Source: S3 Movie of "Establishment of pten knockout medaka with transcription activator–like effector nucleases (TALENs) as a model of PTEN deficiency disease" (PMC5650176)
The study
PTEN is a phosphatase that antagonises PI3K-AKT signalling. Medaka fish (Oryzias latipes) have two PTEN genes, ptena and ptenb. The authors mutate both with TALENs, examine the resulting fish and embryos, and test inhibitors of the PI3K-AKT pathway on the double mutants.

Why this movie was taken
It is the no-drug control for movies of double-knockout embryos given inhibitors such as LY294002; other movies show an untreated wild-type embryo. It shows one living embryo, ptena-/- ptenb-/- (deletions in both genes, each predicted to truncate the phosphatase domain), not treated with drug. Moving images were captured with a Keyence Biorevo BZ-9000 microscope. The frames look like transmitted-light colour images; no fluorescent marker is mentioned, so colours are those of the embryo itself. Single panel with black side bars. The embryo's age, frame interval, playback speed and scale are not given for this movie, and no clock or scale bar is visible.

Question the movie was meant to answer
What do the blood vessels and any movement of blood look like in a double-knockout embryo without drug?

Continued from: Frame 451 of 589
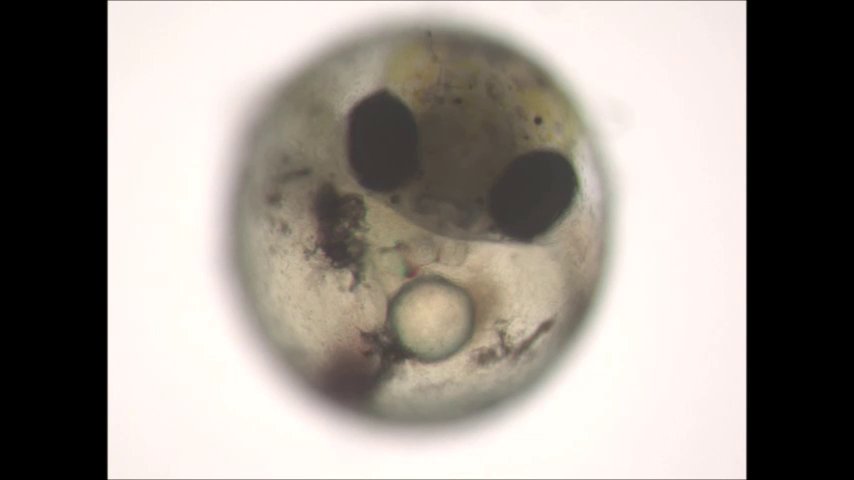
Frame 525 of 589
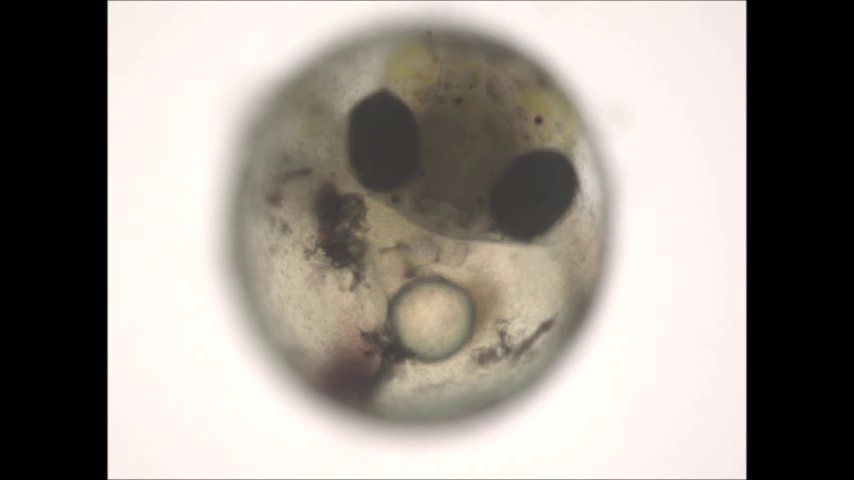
The heart beats several times in this interval, and its rhythm is unchanged: one movement about every 20 frames, or about 13.5 if the faster reading is right. The sequence of strong fringes through frame 463, faint ones at 476-488, strong ones in reverse order at 500-513 and a plain spot at 525 looks like one slow swing out and back, but it is not. A similar displacement is caught first in one colour exposure and later in another, which reverses the hues without the tissue having moved the opposite way. The slow apparent cycle is the beat slipping against the exposure rhythm.

The whole egg also makes slight movements, as its edge fringes swap. The heart-region movement is much stronger and tightly confined, so local motion, most simply cardiac muscle contracting without either Pten, is still needed.

The rounded compartments do not visibly empty, and the brownish haze stays put. The clearest lasting change is on the yolk. The reddish fringe of the blood pool spreads farther beside the droplet's melanophore clump, steadily rather than in pulses. Red cells may be seeping there, but none is seen streaming away.

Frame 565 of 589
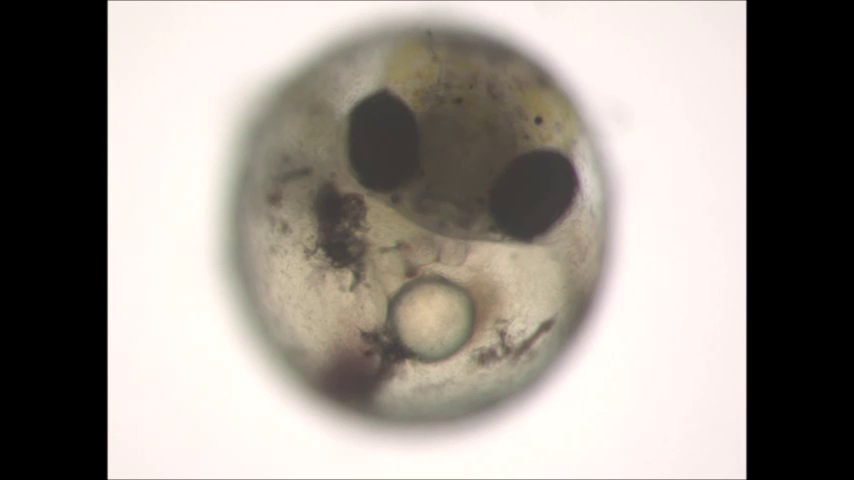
The heart region goes on beating, and a slight movement of the whole egg is superimposed. The dark spot against the droplet, plain at frame 525, and the compartment beside it become fringed when one exposure is renewed at about 532, with the eyes nearly in place in that exposure. This local change cannot come from the egg's movement, so it most simply reflects cardiac muscle contracting without either Pten.

The exposures at about 540 and 556 then catch the eyes and droplet a very small distance to opposite sides of their usual place. The eyes and egg edge therefore fringe most strongly around 558 and less by 565, when one of those exposures has been replaced. Trunk flexing or a nudge could move the egg this way. The fringes on the rounded outlines in these frames are poor evidence for a beat.

The compartments do not visibly empty and the brownish haze is unchanged. The reddish fringe of the blood pool keeps spreading over the yolk surface beside the droplet's clump. No blood cells are seen streaming, so circulation remains undemonstrated.

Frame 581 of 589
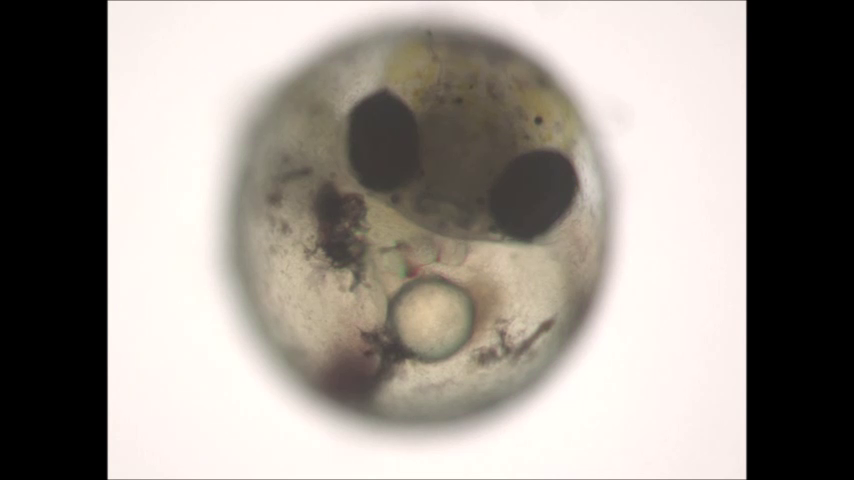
The heart region is still beating as the movie nears its end. The dark spot against the droplet, weakly fringed at frame 565, has a strong pair of opposite hues when one exposure is renewed at about 573, and it keeps them to 581 because that exposure is still on display. The seam between the neighbouring rounded outlines is fringed too. The eyes and droplet also sit very slightly aside in the same exposure, so part of the fringing is shared, but the spot's is far stronger and local, most simply cardiac muscle contracting without either Pten. Over all exposures the movement repeats every 20.4 frames, or about 13.4 if it is faster than the sampling, and is confined to this tissue and the nearest edge of the large melanophore clump. That makes a heartbeat well supported.

The rounded compartments neither empty nor gain a clear haemoglobin tint. Red cells instead appear to lie in the pool beyond the droplet, whose reddish fringe has spread a short way headward over the yolk without a pulse. This untreated mutant therefore shows a beating heart without visible circulation; flow may be absent, weak or hidden from this view.

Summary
This medaka embryo lacks functional Ptena and Ptenb, which would normally oppose PI3K by removing PIP3. It has nonetheless built pigmented eyes, a brain, melanophores and, most likely, red blood cells. The tissue between snout and oil droplet, where the heart is expected, moves rhythmically from start to end. Each picture combines three successive colour exposures, one renewed about every eight frames, so motion shows as fringes that can be held for up to 24 frames. Taken one exposure at a time, the movement repeats every 20.4 frames, or about every 13.4 if it outpaces the sampling; the apparent bouts, lulls and reversals are the beat slipping against the exposure rhythm. Slight whole-egg shifts, mostly a fraction of a pixel, were added near 103, 321-338, 394, 443 and 540-556. A haemoglobin-coloured pool lies at the yolk's margin beyond the droplet. From about frame 151 to the end its reddish fringe spreads headward beside the droplet's melanophore clump, over an area roughly one-seventh of an eye, steadily and without a pulse. The rounded compartments never visibly empty, and no blood cells stream across the yolk. The playback speed is unknown, so no beats per minute can be given.

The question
In this double knockout without drug, the heart beats but no blood-filled vein can be traced across the yolk in any part of the movie, and no stream of cells is seen. In the study's wild-type movie, by contrast, blood-filled veins ring the droplet and cross the yolk, and red heart chambers change visibly between exposures. The mutant's red cells appear to lie pooled beyond the droplet. A similar pool lies beside the droplet in the study's double knockout given TPCK that formed no Cuvierian duct, the large yolk vein. Missing or unconnected yolk veins are therefore the likeliest reading. Weak flow, hidden vessels and differences in age or orientation between the movies remain possible, and one embryo cannot show how common this is or whether a drug corrects it.

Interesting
First, a beating heart beside stationary blood suggests that the plumbing, rather than the pacemaker, fails. A medaka versican mutant also keeps a heartbeat without flow, with blood cells left where they form [PMC6603046]. Zebrafish lacking Pten instead show excess sprouting after normal first vessels [PMC3759335], so medaka may need Pten earlier. I am confident of the beat, fairly confident of the pool and less sure of the missing veins. Endothelial and red-cell reporters in mutants and siblings would test this.

Second, the pool's fringe creeps headward without a pulse. Red cells may be seeping through unlined spaces, or a slow shift of the yolk surface may carry them; I am unsure which. Tracking labelled red cells together with surface landmarks would separate these.

Third, the melanophores form dense, irregular clumps, one beside the pool. In normal medaka they often gather along yolk veins, so clumping may reflect misplaced or missing vessels, or altered pigment-cell migration when PI3K is unrestrained. The clumps are clear, but their abnormality is uncertain. Mapping melanophores against labelled vessels in stage-matched siblings, with and without inhibitor, would test this.

